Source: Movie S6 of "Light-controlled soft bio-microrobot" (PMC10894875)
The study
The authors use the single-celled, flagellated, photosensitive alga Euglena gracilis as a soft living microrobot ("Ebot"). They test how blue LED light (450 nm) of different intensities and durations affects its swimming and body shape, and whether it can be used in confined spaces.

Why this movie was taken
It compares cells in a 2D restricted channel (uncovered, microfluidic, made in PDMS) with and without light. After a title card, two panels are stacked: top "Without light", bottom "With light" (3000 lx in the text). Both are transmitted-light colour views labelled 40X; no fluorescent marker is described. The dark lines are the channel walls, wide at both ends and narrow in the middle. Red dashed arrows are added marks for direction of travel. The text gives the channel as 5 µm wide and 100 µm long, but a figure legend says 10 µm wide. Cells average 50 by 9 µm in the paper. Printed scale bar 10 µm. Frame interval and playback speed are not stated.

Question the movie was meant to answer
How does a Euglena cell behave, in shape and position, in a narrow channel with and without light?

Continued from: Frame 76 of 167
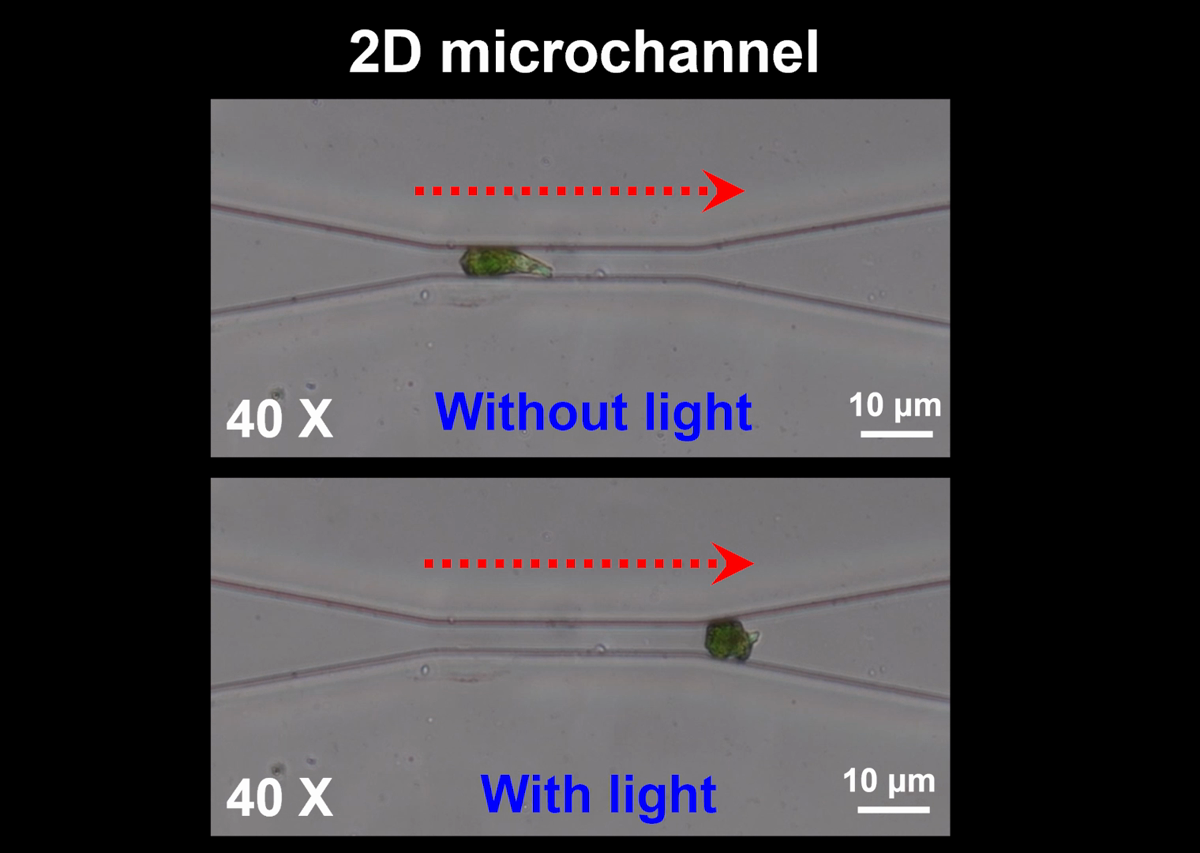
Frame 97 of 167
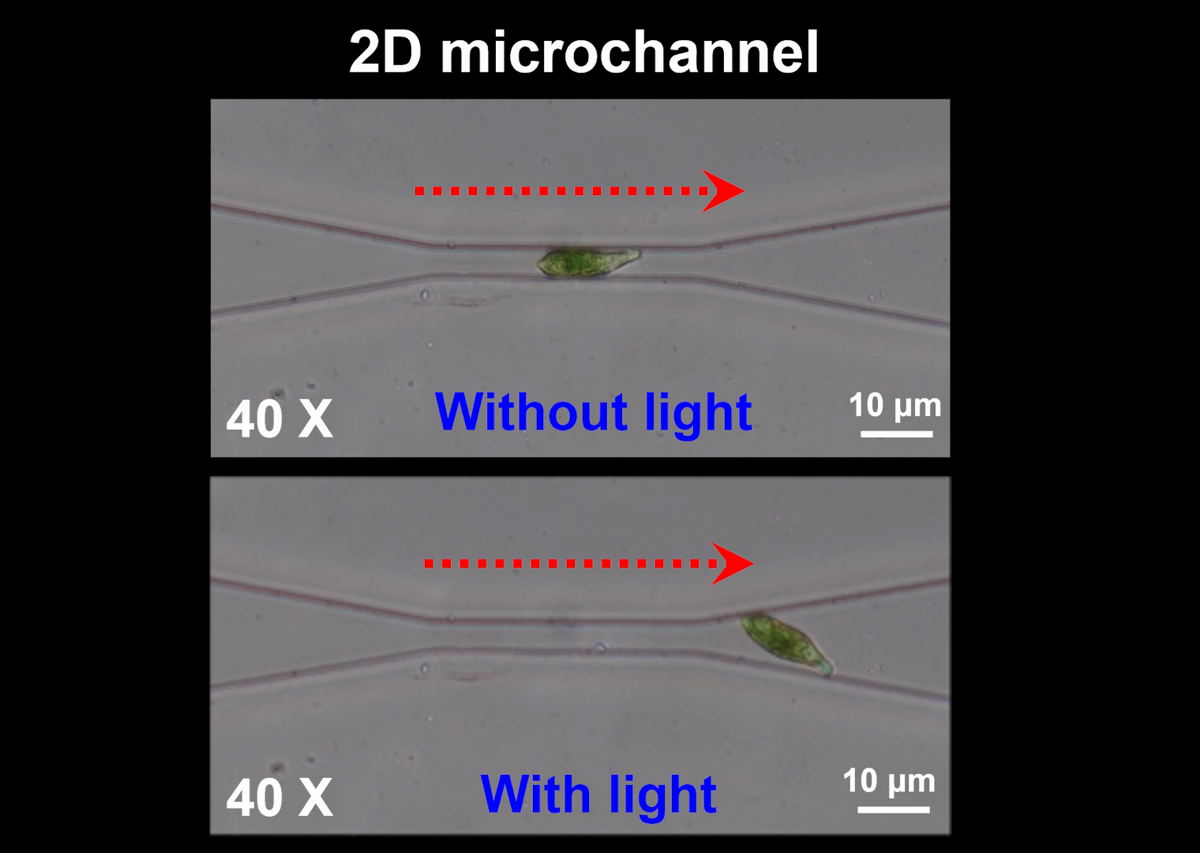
Between parallel walls, the unlit Euglena now turns metaboly into inchworm-like travel, advancing most of a body length without blue light. It contracts deeply three times. The first contraction works mainly by drawing the rear up while the front holds, but in the other two the tip withdraws nearly as far as the rear advances. The gain comes mostly in the re-extensions: the neck pushes forward by up to half a body length while the rear ends almost where it was, or gives back only a little. Pellicle sliding probably powers each step, with the swollen rear now gripping the walls during extension, possibly helped by flagellar pull. This corrects my idea that gripping does not differ between the ends there.

The lit cell recovers its spindle shape once the pulse is over, glides about half a body length at nearly constant length, then turns obliquely and slows with its rear against one wall and its tip near the other. Flagellar steering is probable, now that the exit gives room to turn. No further pulse or strong shortening is visible while it moves, consistent with light timing its contractions. Its clip then ends and the last image is held, so its final stillness is not behaviour.

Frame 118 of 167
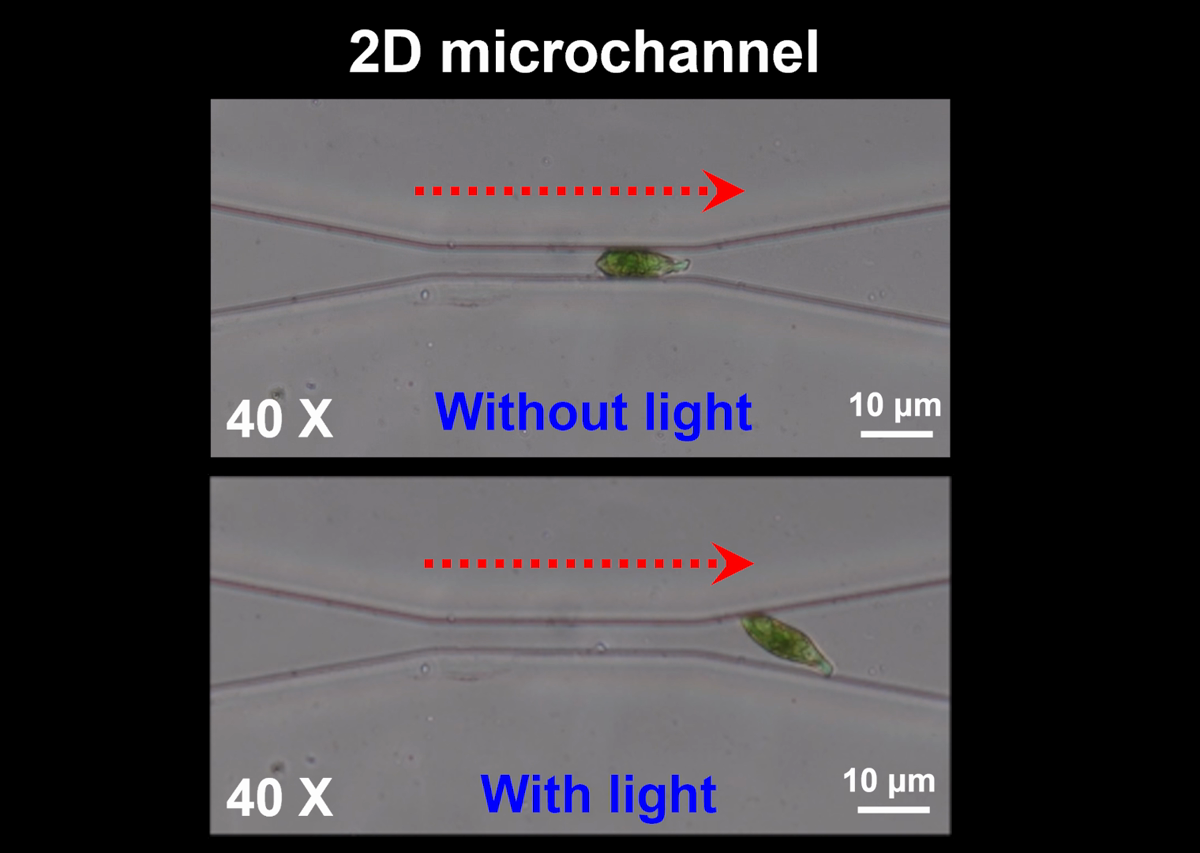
The unlit Euglena keeps moving toward the exit without blue light, advancing about half a body length and bringing its tip to the edge of the widening. It contracts deeply twice, each time to a plug filling the channel. The first gains some ground, its rear drawing up further than its tip withdraws. The second gains none: the tip withdraws further than the rear advances, and as the cell then doubles in length its neck advance only restores what was lost. More than half of the advance comes next, when the elongated body slides forward for a few frames with little change in length, both ends moving together and the pale tip along one wall. Shape change alone cannot explain that step; flagellar pull is likely, though flow is possible. The cell then shortens by about a quarter in all, mostly through its rear, and a small re-extension moves its ends apart almost equally. Inching and gliding therefore alternate in the same stretch of channel.

The lit cell's image does not change at all, down to fine detail, so its clip has ended and only the last picture is held. Nothing after that can be read as a response to light or darkness.

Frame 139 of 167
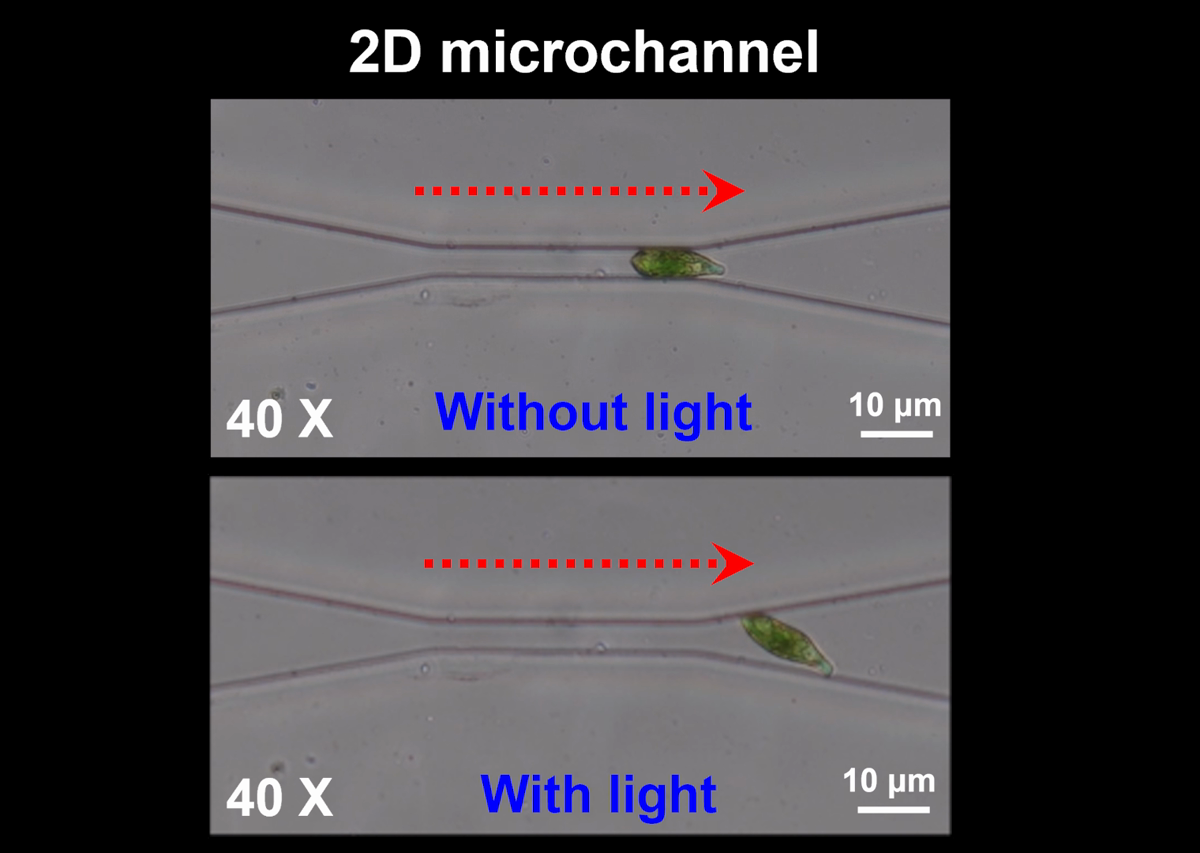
The unlit Euglena continues its inchworm-like travel without blue light and pushes its tip into the widening, advancing nearly two-fifths of its extended length. It contracts deeply three times, by between a third and nearly a half. The first cycle gains very little: the cell shortens by nearly two-fifths, mostly by withdrawing its tip, and re-extends at both ends to about where it began. In the next two, its rear draws up only slightly further than its tip withdraws, so contraction itself moves the body little. The gain comes in the extensions that follow, when the neck advances at least four times as far as the rear slips back. Since the first contraction was about as deep as the third, depth alone does not decide whether ground is gained. Pellicle sliding supplies the shape change, and the rear's grip on the walls, an easier path for the neck into the widening, or flagellar pull probably sets the direction.

The lit cell remains a held image. Its tip reached the exit much earlier, but one cell per condition and unstated playback speeds prevent crediting light.

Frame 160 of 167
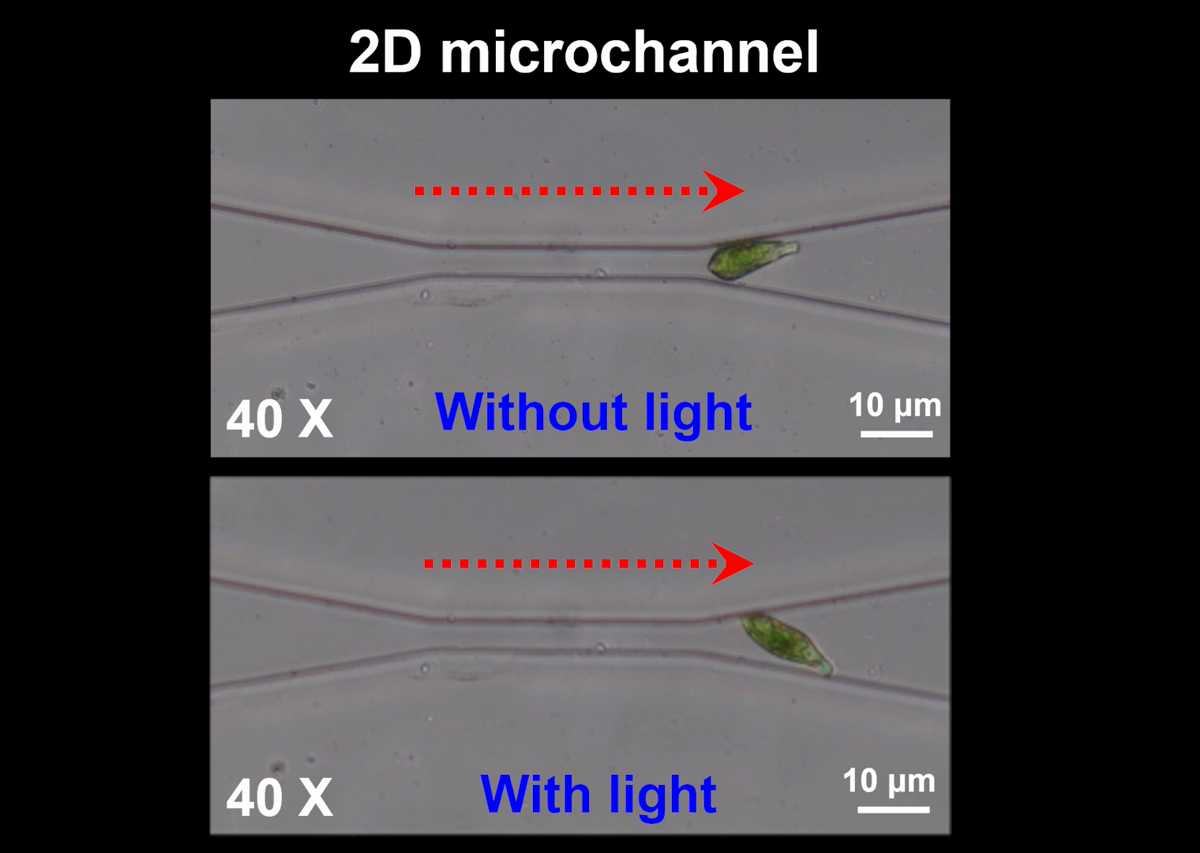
The unlit Euglena leaves the constriction without blue light, advancing about four-fifths of its extended length, twice its previous gain, with only one deep contraction. After a brief shortening by a quarter that it quickly reverses, it creeps forward by about a fifth of its length, then shortens by about two-fifths into a plug at the mouth of the exit. Its rear draws up and its tip withdraws by about equal amounts, so the contraction itself gains little. When the cell re-extends, its rear holds almost still while the neck advances, so lengthening costs little ground. It then glides on, ending tilted along one diverging wall with its rear at the start of the widening.

Pellicle sliding probably drives the contraction cycles. Over half the advance comes while the length changes little, so flagellar pull probably contributes more as the walls open and drag falls, although fluid flow remains possible. The lit cell also gained ground while lengthening at this exit, so channel geometry probably matters in both conditions. The lit cell is still unchanged, as expected for a held image.

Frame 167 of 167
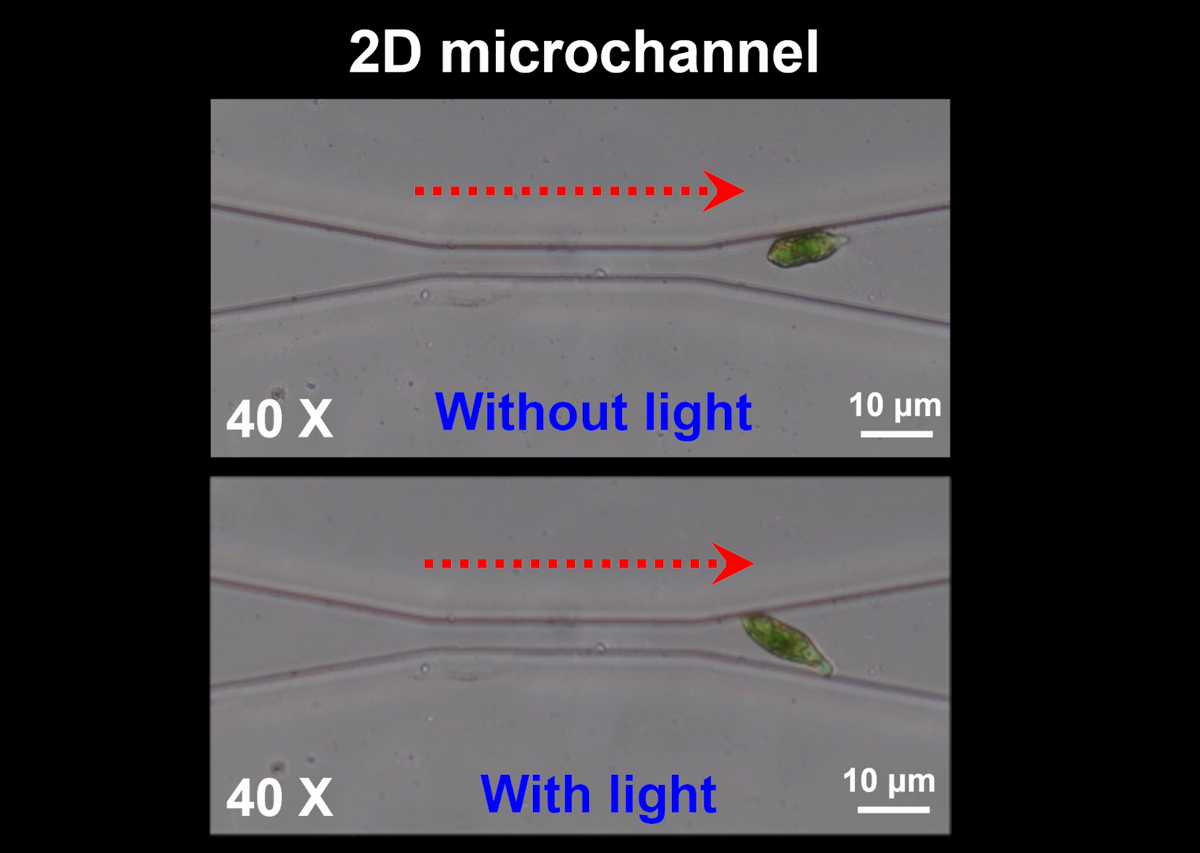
The unlit Euglena keeps up metaboly in the widening exit, still without blue light, and advances about three-fifths of its extended length. Its first cycle gains only about a seventh of a length: it shortens by about a third into a lumpy, rounded body at the mouth, then re-extends as its neck advances and its rear slips slightly back. Most travel comes as it next shortens, with tip and rear both moving forward, which contraction alone cannot explain; flagellar pull is likely. It then rounds into two lobes wider than the channel and re-extends clear of the far wall, its rear again slipping back as its neck advances. Pellicle sliding therefore continues without wedging between both walls, although one-sided contact may remain.

The lit cell is unchanged, its image still held. Both cells passed the constriction by deforming; light was not required, but six pulses each accompanied shortening, suggesting that it can time contractions.

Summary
Euglena gets through a passage about as narrow as its body by combining metaboly, probably driven by sliding pellicle strips, with glides at nearly constant length, probably pulled by the unresolved flagellum. Times are frame numbers, since the interval is not stated. Both cells begin at the mouth (frame 17), the unlit one rounded and the lit one spindle-shaped, and both enter by extending a pale neck (24–33). The lit cell shortens with each of six blue pulses (25–26, 34–35, 43–45, 54–55, 68 and 74–75) and re-extends after each. It travels largely while elongated, puts its tip into the exit by 67 and has nearly all its body out of the parallel part by 76. Its clip ends at 90 and the last image is held from then on. The unlit cell contracts spontaneously throughout and loses about a quarter of a body length from 45 to 76. It then moves forward by inching (76–97 and 126–139) and by gliding (111–114), leaves the constriction by 160 and is still changing shape at 167.

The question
The movie answers partly. It clearly shows that both cells pass by repeatedly switching between a compact, often wall-filling plug and a tapered spindle, so blue light is not required for deformation or passage (unlit cell: 33, 42, 86, 160). In the lit cell, every pulse brings a shortening of a fifth to nearly a half, most convincingly at 34–36, 43–46, 54–55 and 74–76. In the dark between and after pulses it never shortens by more than about a seventh, while the unlit cell contracts strongly about ten times in the same stretch (17–90) at irregular intervals. Coincidence is therefore unlikely, and light probably triggers contractions in this cell. The lit cell reaches the exit earlier in the movie, but contraction often gained no ground. One cell per condition, different starting shapes, unstated playback speeds and the held image prevent crediting light with faster passage.

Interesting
1. Similar contractions can gain or lose ground. The unlit cell's ends move almost symmetrically at 45–53 and 103–111, but at 76–97 and 126–139 its rear holds while its neck extends, and that is where most of the inching gain arises. Travel may depend on which end grips the wall. I am fairly sure of the asymmetry, less of the cause. Traction measurements on soft walls, or channels with different friction, could test it.

2. The lit cell's shape follows the light closely. It is still elongated when the light first appears in five of six pulses (25, 34, 43, 54, 74), is most compact in the last lit frame or the first dark one, and is longer again one frame later every time. No frame shows contraction going on in the dark. Fast cAMP signalling would fit: in other work cAMP rises within about 0.1 s of light, drops within about 50 ms of darkness, and the rise needs photoactivated adenylyl cyclase (PMC13024336). Confidence is fairly high for the light link in this cell, low for the pathway. Randomly timed pulses, faster imaging and knockdown of the cyclase would test it.

3. Both cells also advance with little length change (37–42, 48–53, 111–114, 155–160), and the unlit cell's tip moves forward even while it shortens (164–165). Flagellar pull probably adds to metaboly, but flow is possible. Tracer beads, high-speed flagellar imaging and deflagellated cells could separate them.

